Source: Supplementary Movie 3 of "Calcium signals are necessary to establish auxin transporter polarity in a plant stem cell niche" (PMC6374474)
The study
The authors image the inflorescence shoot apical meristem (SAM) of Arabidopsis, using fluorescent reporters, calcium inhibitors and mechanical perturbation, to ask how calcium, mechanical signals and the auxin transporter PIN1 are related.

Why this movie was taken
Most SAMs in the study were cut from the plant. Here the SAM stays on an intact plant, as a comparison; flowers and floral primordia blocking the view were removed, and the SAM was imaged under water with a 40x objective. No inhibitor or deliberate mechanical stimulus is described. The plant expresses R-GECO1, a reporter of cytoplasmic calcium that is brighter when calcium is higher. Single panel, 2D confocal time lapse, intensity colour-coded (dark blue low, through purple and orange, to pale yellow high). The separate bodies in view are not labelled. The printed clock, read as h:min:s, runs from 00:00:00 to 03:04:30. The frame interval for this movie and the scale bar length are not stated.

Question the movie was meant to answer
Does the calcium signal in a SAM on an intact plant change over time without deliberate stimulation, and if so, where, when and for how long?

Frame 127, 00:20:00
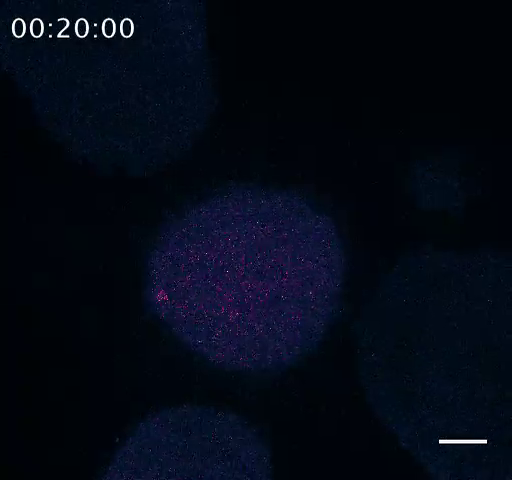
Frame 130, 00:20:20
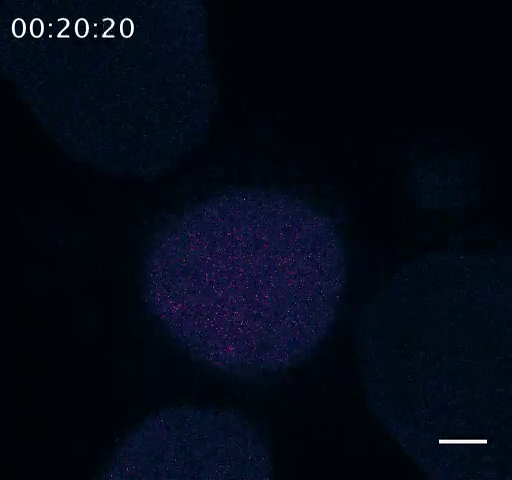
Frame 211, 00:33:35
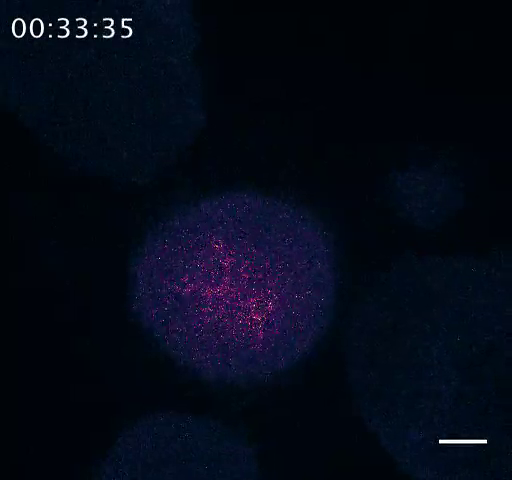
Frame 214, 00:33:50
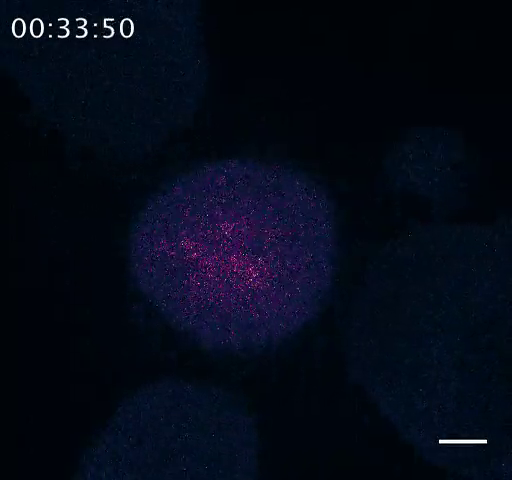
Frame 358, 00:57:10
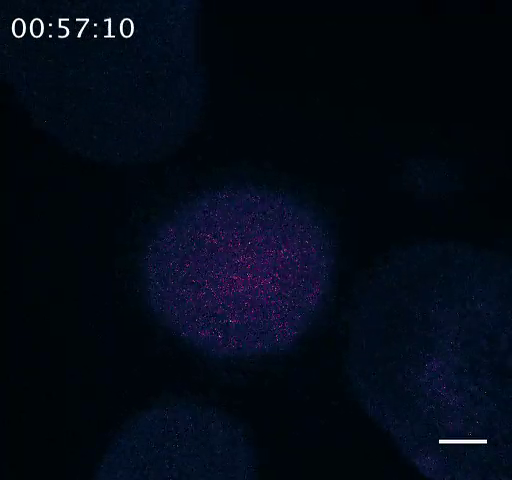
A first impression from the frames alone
The large bud shows a faint interior calcium patch shortly before each of the dome's first four group rises, as if it runs on a similar rhythm slightly ahead. Seen: the large bud has a faint diffuse interior patch at 0:26:05 (dome rise from about 0:27), 0:41:30 (dome rise from about 0:43:30), 0:57:10 to 0:58:00 (dome patch growing then) and 1:08:30 (dome rise from about 1:09:10). It looks dark or nearly even at 0:20, 0:36:25 and 0:52:25. The notes treated single instances as unrelated or as depth effects. The recurrence suggests that bud and dome share a period, with the bud leading or in phase. Inference: a systemic signal from the stem, a common mechanical or water-status input, or tissue continuity below the plane could synchronise separate organs. The patches are faint and the plane changes depth, so phase locking is not established.

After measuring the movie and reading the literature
One bud's calcium pulses often precede the meristem's
On the one intact Arabidopsis plant filmed, the inside of a neighbouring flower bud brightened with calcium about three to six minutes before each of the shoot tip's first four calcium pulses, but not clearly before the fifth and after the sixth.

The Arabidopsis shoot tip produces slow calcium pulses about every 20 minutes. The paper measures them in the meristem only. The first reader noticed that a large bud beside the dome glowed faintly inside before each of the first four dome pulses.

The glow is real. Averaged images show the same arc of bud tissue lighting and fading repeatedly. A trace following the tissue gives seven bud peaks and six dome peaks. In 4 of 4 early pulses the bud reaches half-rise first, by 5.75, 2.75, 2.75 and 4.25 minutes. Over the whole movie the count is 4 of 6: the fifth is ambiguous and in the sixth the bud is about four minutes late. The correlation is 0.62 with the bud 2.75 minutes ahead (p = 0.002), but p = 0.14 for the first four cycles alone. Section area does not explain it.

What would decide the cause could not be run: 3D imaging, more intact plants, no refocusing, and one apex before and after cutting. One test that could be run went against a spontaneous lead. The first four bud rises begin 0.3-2.0 minutes after abrupt image shifts, presumably refocusing (p = 0.012, found after looking). Other shifts evoke nothing, later bud pulses follow no shift, and the paper's evoked waves are far faster, but the rival stands.

In excised Movie 1, three of three neighbouring organs share the pulses, lagging the meristem by 0.75-2.25 minutes on average, though single peaks in two of them come earlier. In excised Movie 2 both buds lock to the meristem only after 160 minutes, again lagging on average. LaCl3 leaves one weak rise, BAPTA none. Shared pulses are therefore ordinary; bud-first timing was counted only in this plant, and different plants cannot show that cutting changes the order.

My best reading, inferred, is one coupled tissue. The dome's deeper centre rises before its edge in 4 of 6 events, which hints at arrival from below. Since the bud is cut through its interior and the dome near its top, such a wave would show first in the bud without starting there.

The source says oscillations can start in SAM or primordia regions, and a reviewer saw SAM-then-primordia spread in Movie 1. Supplementary Fig. 5c,d, which covers the intact plants, and Fig. 3a show SAM signals only. Nine searches found no bud-meristem timing. What is left as new is a measured bud lead in 4 of 6 events, one plant, cause untested.

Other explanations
1. Refocusing disturbs or reveals the bud. FOR: the first four bud onsets begin 2.0, 1.4, 1.3 and 0.3 min after abrupt image shifts at 20.5, 38.6, 52.7 and 64.9 min; 4 of 7 onsets within 3 min versus 1.3 expected, circular p = 0.012, post hoc. AGAINST: shifts at 33.8, 81.3, 135.3 and 154.3 min evoke no rise; bud events 5-7 have no close preceding shift; three of the four shifts barely change section area; the rises last minutes, whereas the mechanically evoked wave in Supplementary Fig. 10 peaks in under a minute. About 30%; not excluded.
2. Section geometry: bud cut through its interior, dome near its top, so one wave from below shows first in the bud. Fits most data; reversal in event 6 needs a different origin. About 40%, overlapping with the coupling explanation.
3. Independent oscillators matched by chance. FOR: few cycles, p = 0.14 on the first four, sixth event reversed, an extra bud peak, no locking in Movie 2 before 160 min. AGAINST: whole-movie p = 0.002-0.04; locked organs in Movie 1. The surrogates are lenient for a signal that fades with time. About 25-30%.
4. Optical spill or laser/gain change. AGAINST: bud control nearer the dome stays at about 22-27 until about 70 min, and the patch rises first. Under 3%.

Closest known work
PMC6374474 (source; opened, read in passages): nearest known work. Same: the oscillations, primordia taking part, reviewer's SAM-then-primordia remark. Left as new: a traced bud, measured bud-dome lags, and bud-first order in 4 of 6 events on one intact plant.
PMC5317010 (opened, but only a reference-list passage returned; judged by abstract): calcium waves and oscillations in Drosophila imaginal discs; an animal analogue without plant organ order.
PMC9450890 (abstract only): independently paced calcium oscillations in two fly gut cell types.
PMC12187931 (abstract only): wound-evoked calcium waves in Arabidopsis roots.
Nine searches of titles and abstracts found no measurement of calcium timing between buds and shoot meristem; that is a limited search.

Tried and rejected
- Global gain or optical spill: rejected.
- Section area drives the patch: rejected, r = 0.17, lag unchanged after regression.
- Region placement inside the patch makes the lead: rejected; outside the patch the lead is lost.
- Lead in every event: rejected, 4 of 6.
- Bud-first as a general rule: rejected by average lag in Movies 1-2.
- Meristem-first as a strict rule in excised SAMs: also not supported. Movie 1 left bud peaks later in 6 of 6, but the bottom-right bud peaks earlier at 38.7 and 64.1 min and the top bud earlier at 42.4 min (SAM 45.1, 65.4). Movie 2 left bud is later in 10 of 12 matched peaks, earlier in 2. These boxes were fixed, not tracked, and Movie 1 has an image-wide step at about 35-50 min.
- All buds on one clock in Movie 3: not supported.
- Refocusing as trigger: NOT rejected.

